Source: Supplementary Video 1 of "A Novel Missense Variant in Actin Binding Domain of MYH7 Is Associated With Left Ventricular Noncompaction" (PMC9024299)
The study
The authors sequence a family with left ventricular non-compaction, a disorder of the heart wall, and study the gene MYH7 (myosin heavy chain 7). To test its role in vertebrate heart development, they inject one-cell zebrafish embryos with Cas9 protein and a guide RNA targeting exon 18 of MYH7, and follow the injected fish daily. Scramble guide RNA serves as control in the study.

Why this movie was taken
It is part of the description of live MYH7 knockout larvae. One knockout larva at 5 days post-fertilization is filmed in a single panel, with transmitted light and natural colour; no fluorescent marker is visible. It lies on its side, head to the right. No control larva is shown. The methods describe an Olympus stereomicroscope with a colour camera for live imaging. The file has 144 frames; frame interval, playback speed and scale are not given, and no clock or scale bar is printed.

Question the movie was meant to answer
How do the heart and its surroundings look in this larva, how does the heart move, and is blood movement visible?

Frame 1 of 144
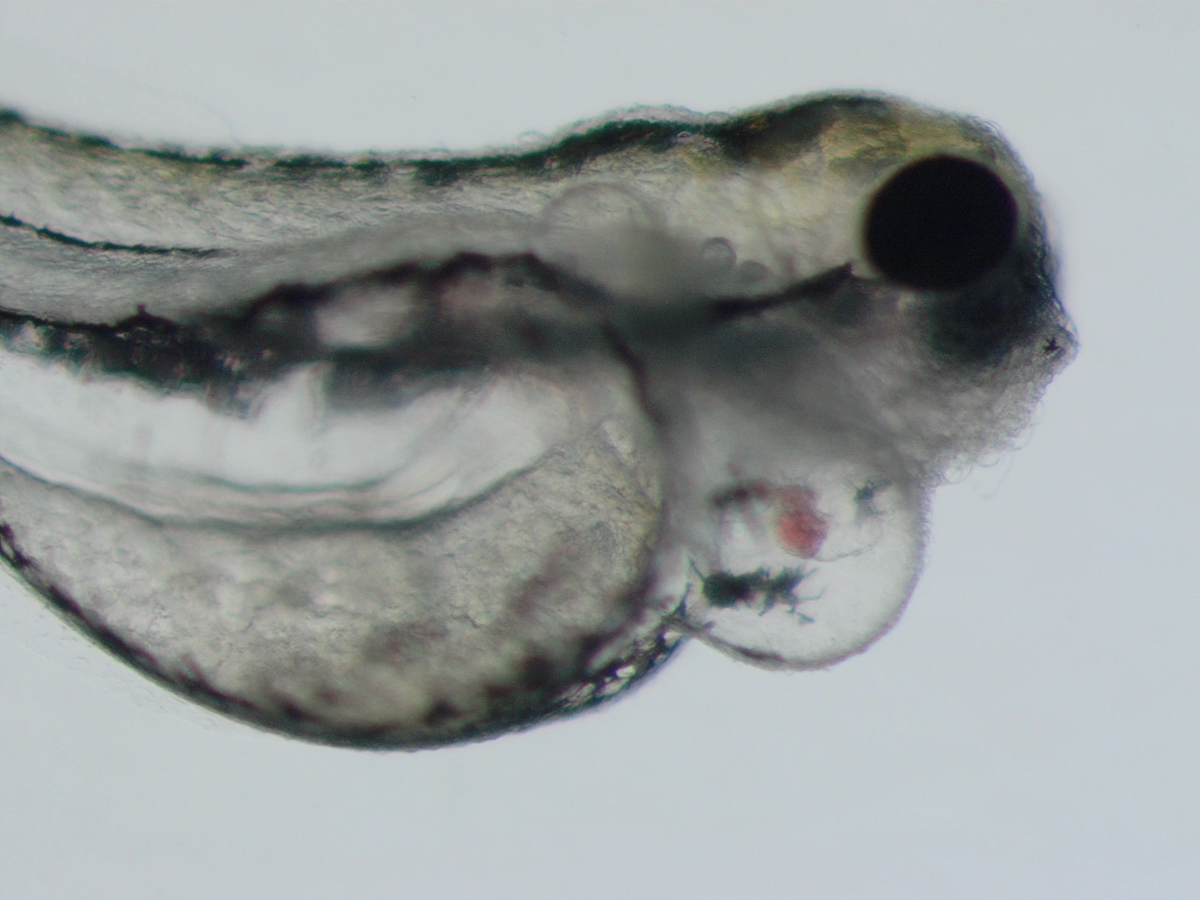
The system is the heart of a 5-day zebrafish larva, suspended in its pericardial sac between yolk and lower jaw. Normally, venous blood enters the atrium, the ventricle pushes it into the outflow tract toward the gills and body, and valves limit backflow. Each beat depends on myosin heavy chains pulling on actin in the sarcomeres; in zebrafish, a proposed MYH7 homolog, vmhcl, is mainly ventricular, and its loss causes pericardial oedema and weak pumping (PMC8783688). Cas9 injection at the one-cell stage often gives mosaic knockouts, so some muscle cells may keep a working gene. The movie probes whether this heart still contracts and moves blood.

The larva already shows severe pericardial oedema: fluid has ballooned the sac into a transparent bulge below the body, its wall carrying branched melanophores. Inside, haemoglobin marks a dense pool of red cells with a paler upper part, which a thin bridge of red cells joins to a dark strand toward the yolk. On the jaw side, a thin curved wall encloses a pale space without visible red cells, possibly a second chamber; which chamber is which is unclear. The yolk remains large for this age, and a clear space above it suggests fluid there too. Together these fit poor pumping and fluid retention, although developmental delay or injection toxicity could contribute, and no control is shown. Zebrafish larvae can survive days on diffused oxygen, so being alive does not prove circulation. One frame cannot show beating or flow.

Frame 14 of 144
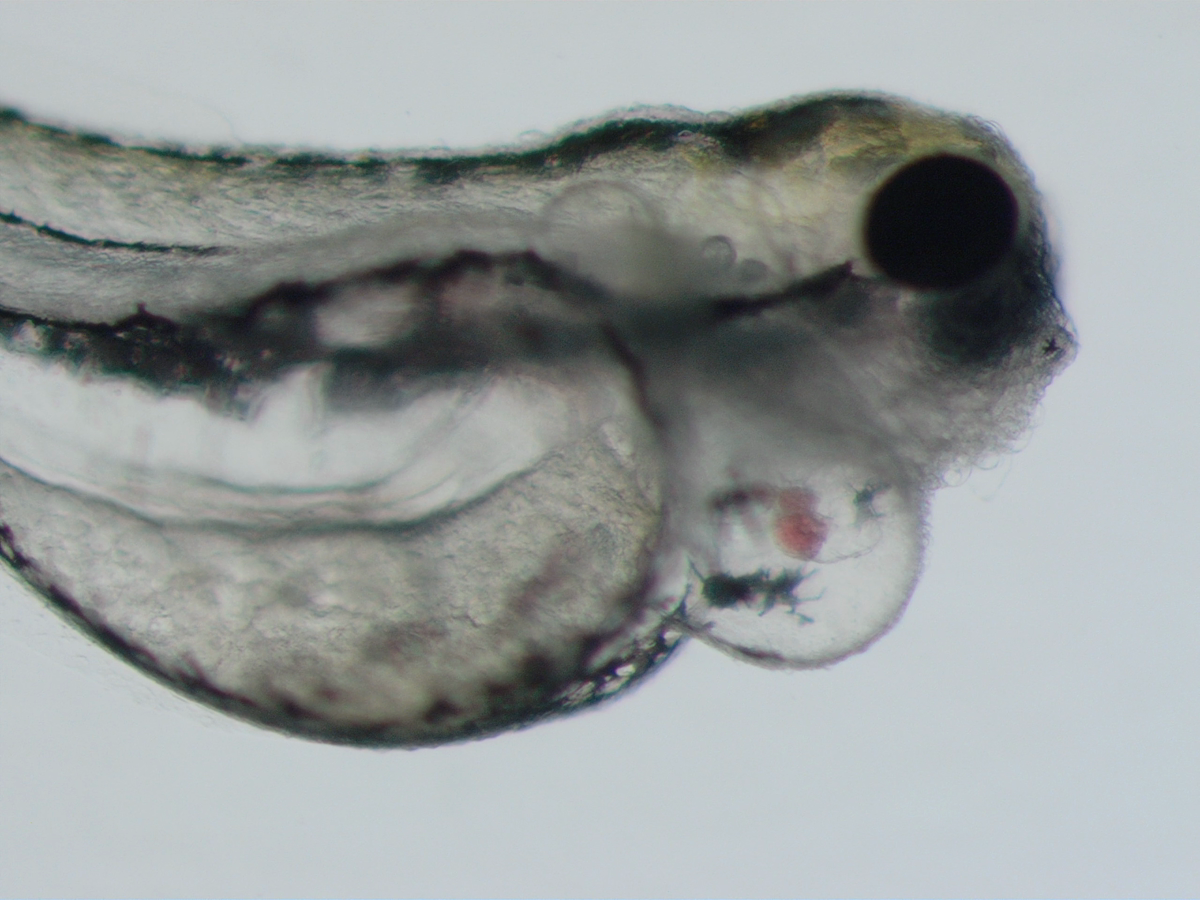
The heart is contracting: it makes two clear strokes and moves blood each time without emptying. A red-cell bridge joins the upper pool to the yolk-side strand at first, breaks abruptly at frame 4, reforms by frame 7, stays filled until frame 11 and breaks again at frame 12; at frame 14 it is returning. As it breaks, the upper pool turns narrow and upright and the dense pool jerks briefly toward the yolk, while the neighbouring melanophores barely move. A fast, local, repeated change like this fits muscle contraction, so some muscle cells still generate force, perhaps with residual MYH7 in a mosaic heart or with other cardiac myosins.

The strokes are eight frames apart, with a long filled pause before the second; this could be a slow beat, but two strokes cannot establish a rhythm. The dense lower pool never clears from the heart, and no red cells visibly stream across the yolk or along the trunk. Blood is therefore probably rocked in place rather than ejected, although pale or out-of-focus flow could be missed. The oedema is unchanged, as expected for fluid that accumulates over hours to days.

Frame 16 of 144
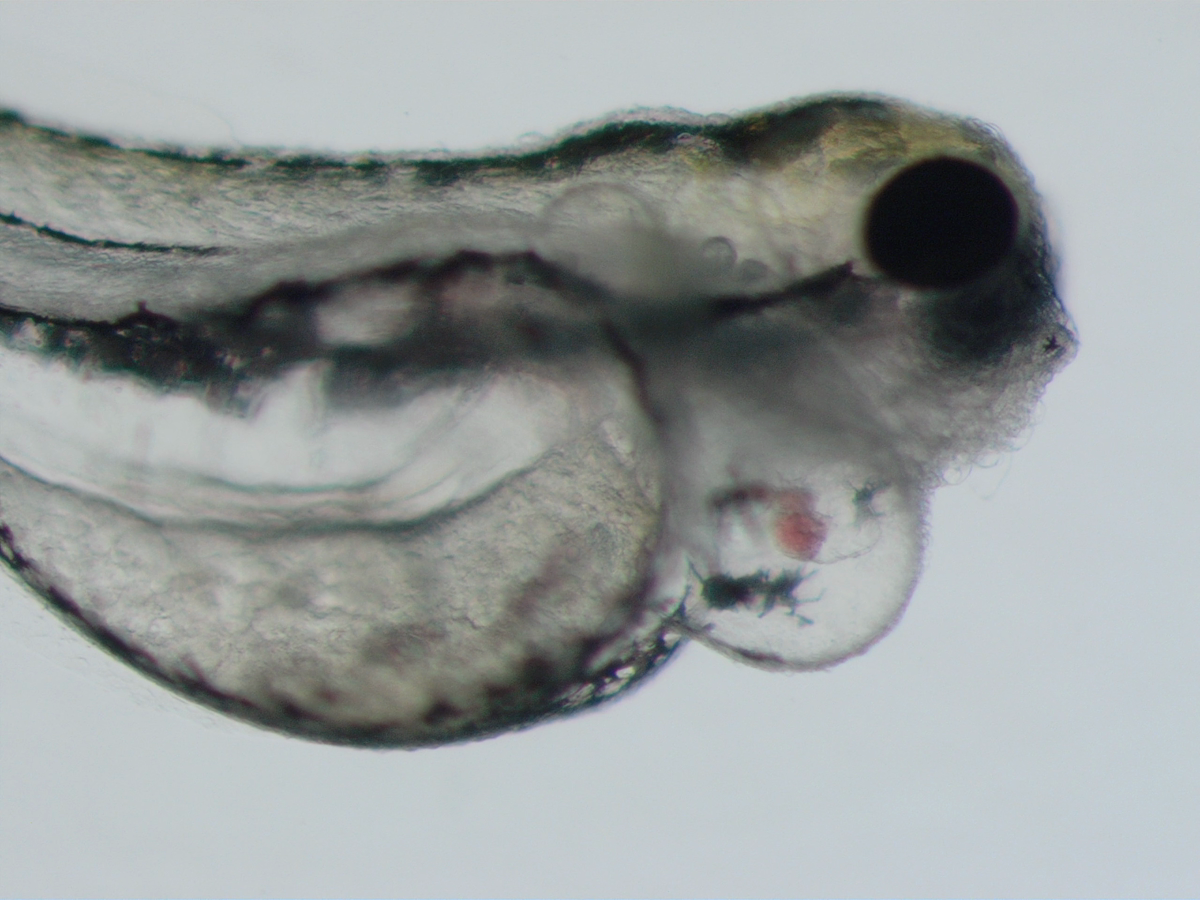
The heart is refilling its yolk-side segment, the slow part of its small stroke. Over these few frames the dense lower part of the red-cell pool hardly changes, while the upper part spreads toward the strand on the yolk side and the bridge of red cells between them steadily thickens. The melanophores beside it keep their shape, and the whole larva moves only marginally, so the change is local to the heart.

Relaxation of the inflow segment would let red cells enter it this way, either back from the pool or from the veins. If they come from the pool, blood is sloshing between connected parts of the heart, as expected when contraction is feeble or valves do not close; valves cannot be resolved here. The shift repeats the refilling seen after the first stroke, so it supports the idea of rocking. No red cells visibly leave the heart or cross the yolk, and the oedema is unchanged.

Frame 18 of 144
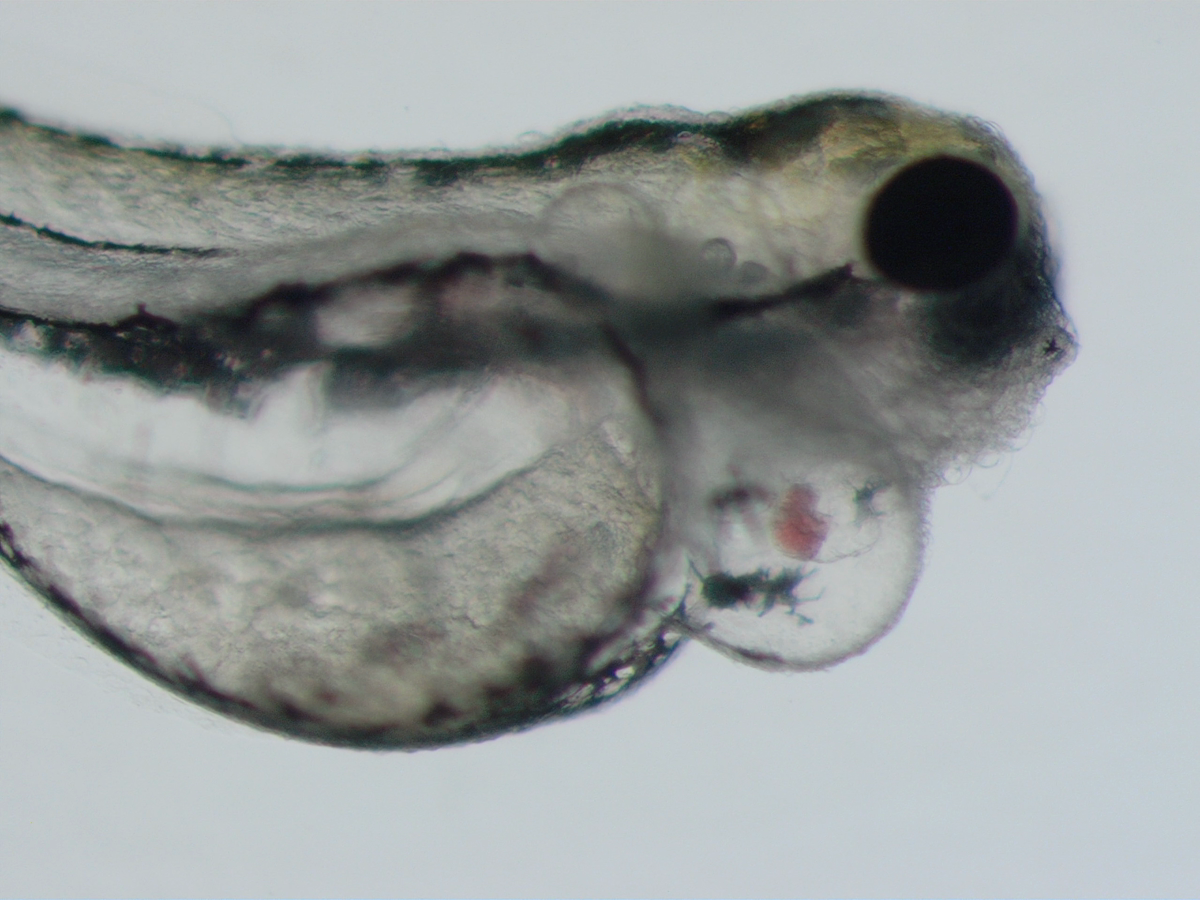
The heart contracts again and shifts its blood away from the yolk side. The red cells bridging the pool and the thin strand thin out and then disappear, leaving a clear gap, while the upper pool becomes taller and more upright. In the same frame that the bridge breaks, the dense lower part jerks slightly toward the yolk, and it springs back in the next; the neighbouring melanophores stay put, so this is a local movement of the heart itself, opposite in blood direction to the refilling just before it.

The simplest reading is that a weakly contracting inflow segment, probably atrium, squeezes its few red cells into the next chamber and tugs on it as it shortens. A twitch of the blood-filled chamber itself could add to the jerk, and the walls are too transparent to tell which contracts. The reversal strengthens the idea of blood rocking between connected compartments, though a net forward step cannot be excluded. No red cells visibly leave toward the gills or trunk.

The dark part of the strand that remains is probably melanophore pigment, so only its red-cell link to the pool should be read as blood.

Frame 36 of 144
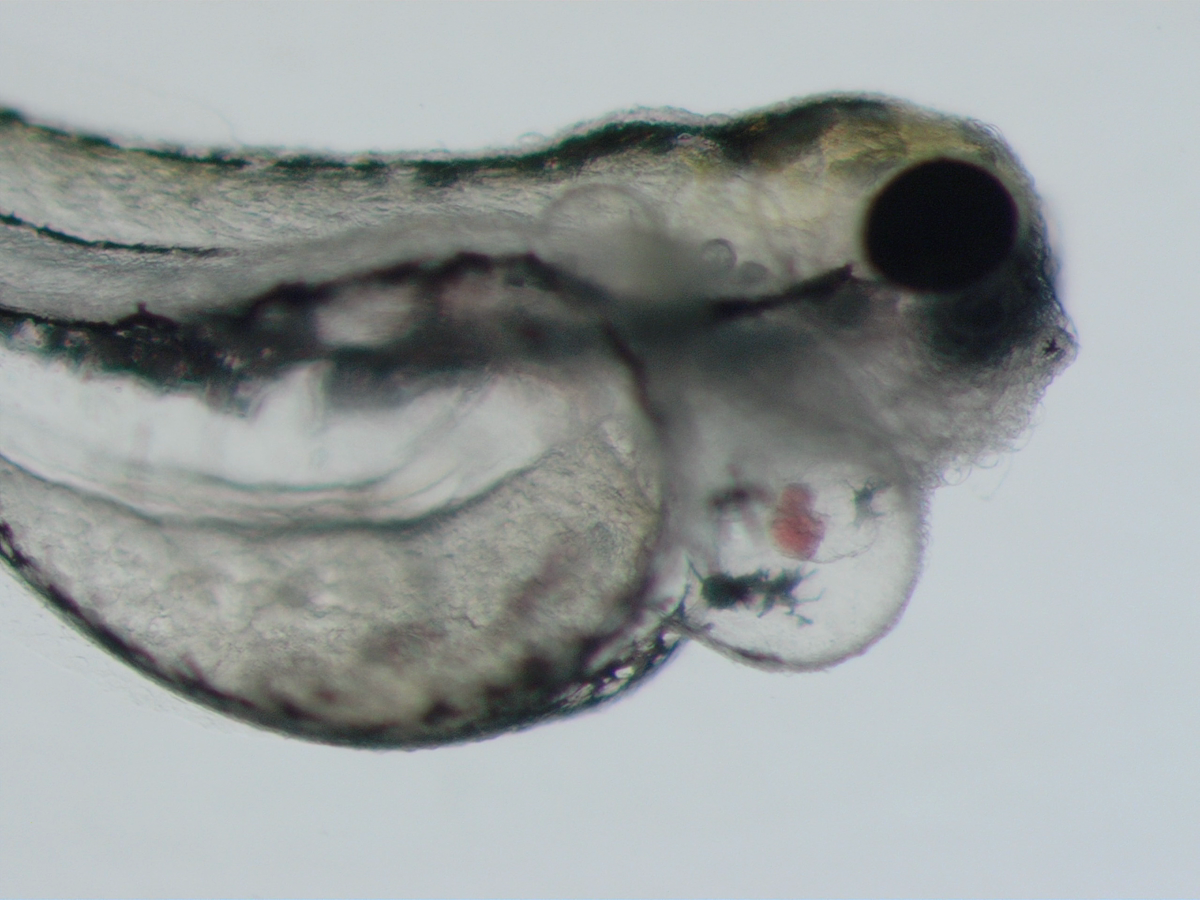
The heart is beating rhythmically. Its red cells alternate repeatedly between two states: a bridge reaching from the upper pool toward the yolk side, and a taller pool separated from the strand by a gap. The bridge forms and clears three times while the head, eye and nearby melanophores barely move. One cycle takes about six frames, and every phase of it is seen, but without a frame interval no rate follows.

Such regularity implies that pacemaker cells still fire and that at least part of the muscle responds, so the defect probably lies more in force or filling than in starting the beat. As the bridge clears, the upper pool darkens and the dense lower pool then swells slightly, before both give blood back as the bridge returns. The lower pool changes by only about a tenth, perhaps because the ventricle contracts poorly while the atrium, which relies mainly on another myosin, amhc (PMC8783688), keeps squeezing; the chambers remain unidentified.

The pool returns to nearly the same form each time, and no red cells visibly leave, which favours back-and-forth rocking over effective ejection.

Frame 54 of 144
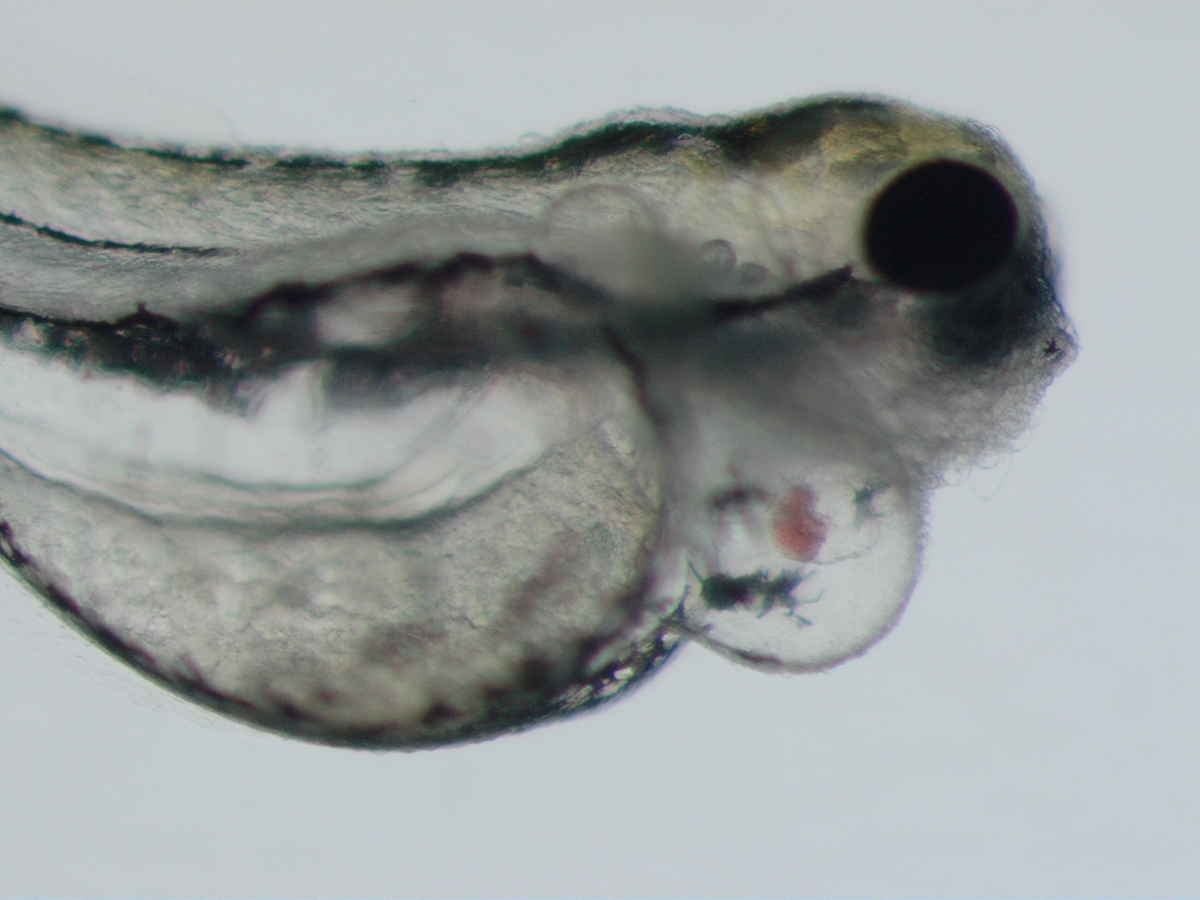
The heart keeps the same steady, small-stroke beat. Its red cells form the bridge toward the yolk side and lose it three more times, returning each time to the taller, separate pool. The cycle still takes about six frames, and the change from bridge to gap seen earlier over just two frames fits that period. No beat is visibly skipped or weakened, so pacemaking and its spread to the responding muscle appear stable over this interval.

The dense lower pool neither empties nor grows from beat to beat. This is what blood trapped between a working inflow segment and a weakly ejecting chamber would do, with backflow through an incompetent valve probably refilling the inflow side. A small forward flow balanced by equal return would look the same, but no red cells visibly travel toward the gills, trunk or yolk. The pericardial oedema is unchanged, so these contractions do not visibly relieve it.

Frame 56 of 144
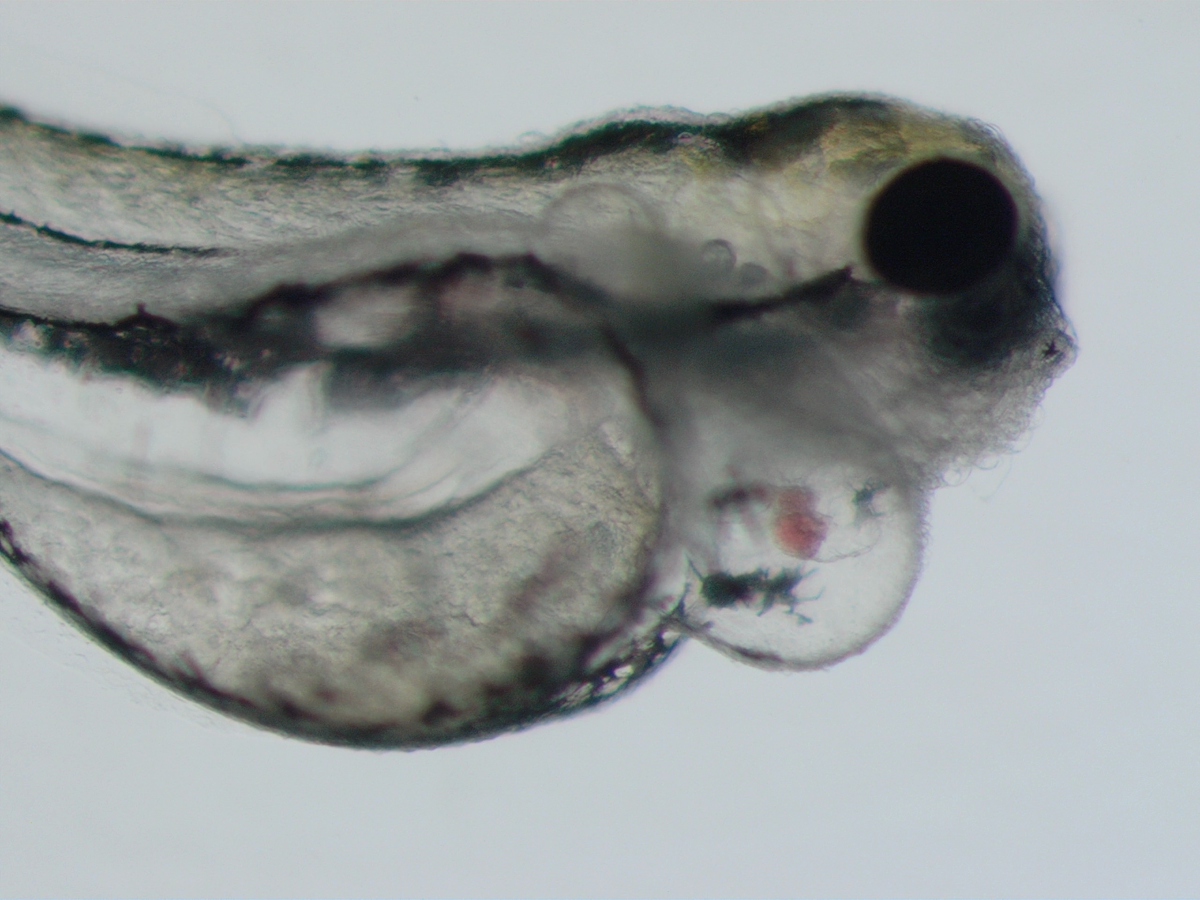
The heart is refilling its inflow segment after a stroke, with its blood still confined to the pool and its link. The upper part of the pool broadens toward the yolk side, and by the end a faint bridge of red cells has largely closed the gap to the pigmented strand, while the dense lower part keeps its form and place. This is the third of a cycle that follows clearing, so the inflow segment is probably relaxing and taking red cells back, from the pool, the veins or both.

The yolk surface and the clear space above it show only the marginal shift of the whole larva. No red cells stream across the yolk, where venous blood normally returns to the heart, so there is still no visible sign of effective circulation. The oedema is unchanged.

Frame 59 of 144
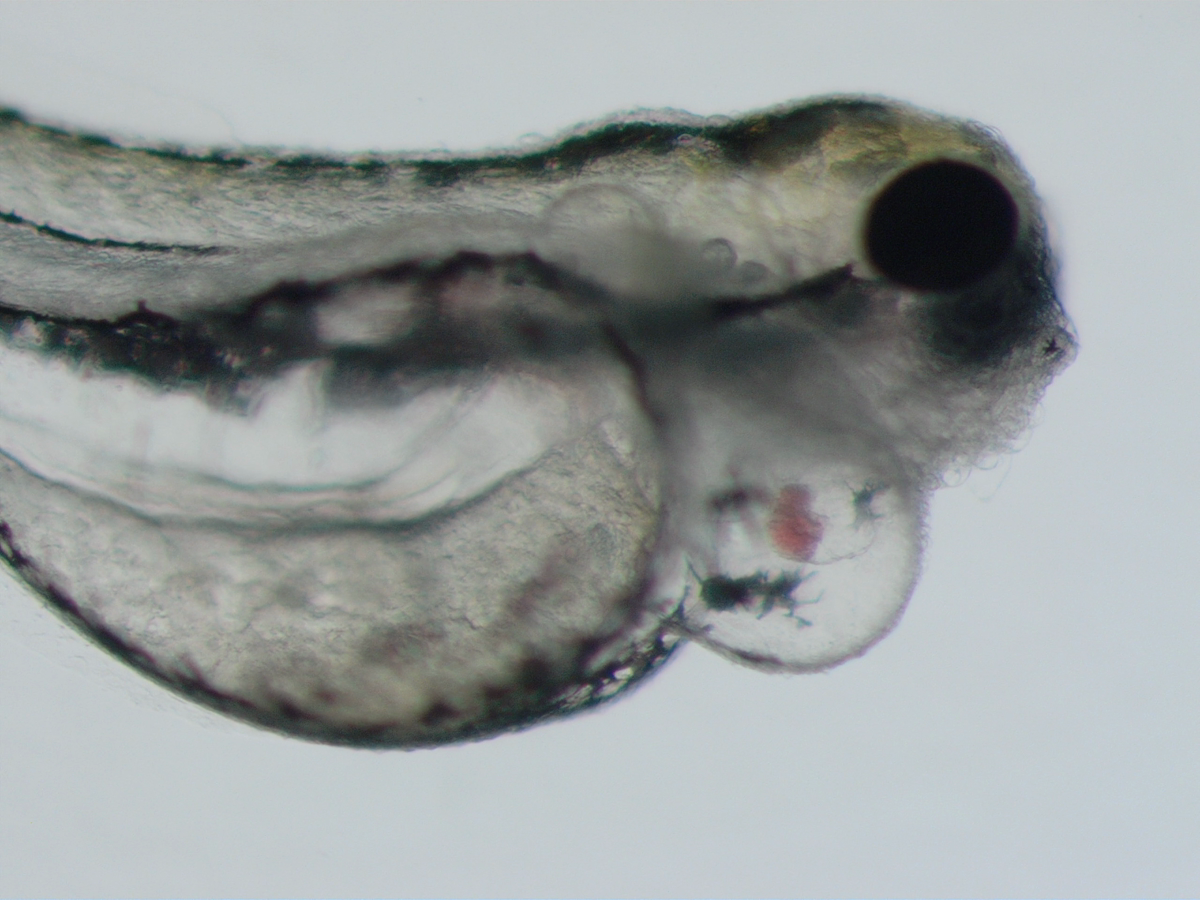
The heart contracts: the red-cell bridge, filled for two frames, breaks abruptly in the last one. The inflow segment empties of visible red cells, the upper pool becomes darker and taller with an indented yolk-side edge, and the whole dense pool jerks toward the pigmented strand. The pale, thin-walled compartment on the jaw side is drawn the same way, while the neighbouring melanophores barely move, so the movement belongs to the heart. A shortening inflow segment that tugs on its neighbours would explain both the emptying and the jerk; a twitch of the blood-filled chamber itself could add to it.

The blood lost from the bridge appears to move into the pool rather than out of the heart. The dense lower pool stays filled, again without visible ejection. The yolk, gut region and the clear space above the yolk show only a slight shift of the whole larva, with no red cells streaming and no clear gut movement. The oedema is unchanged.

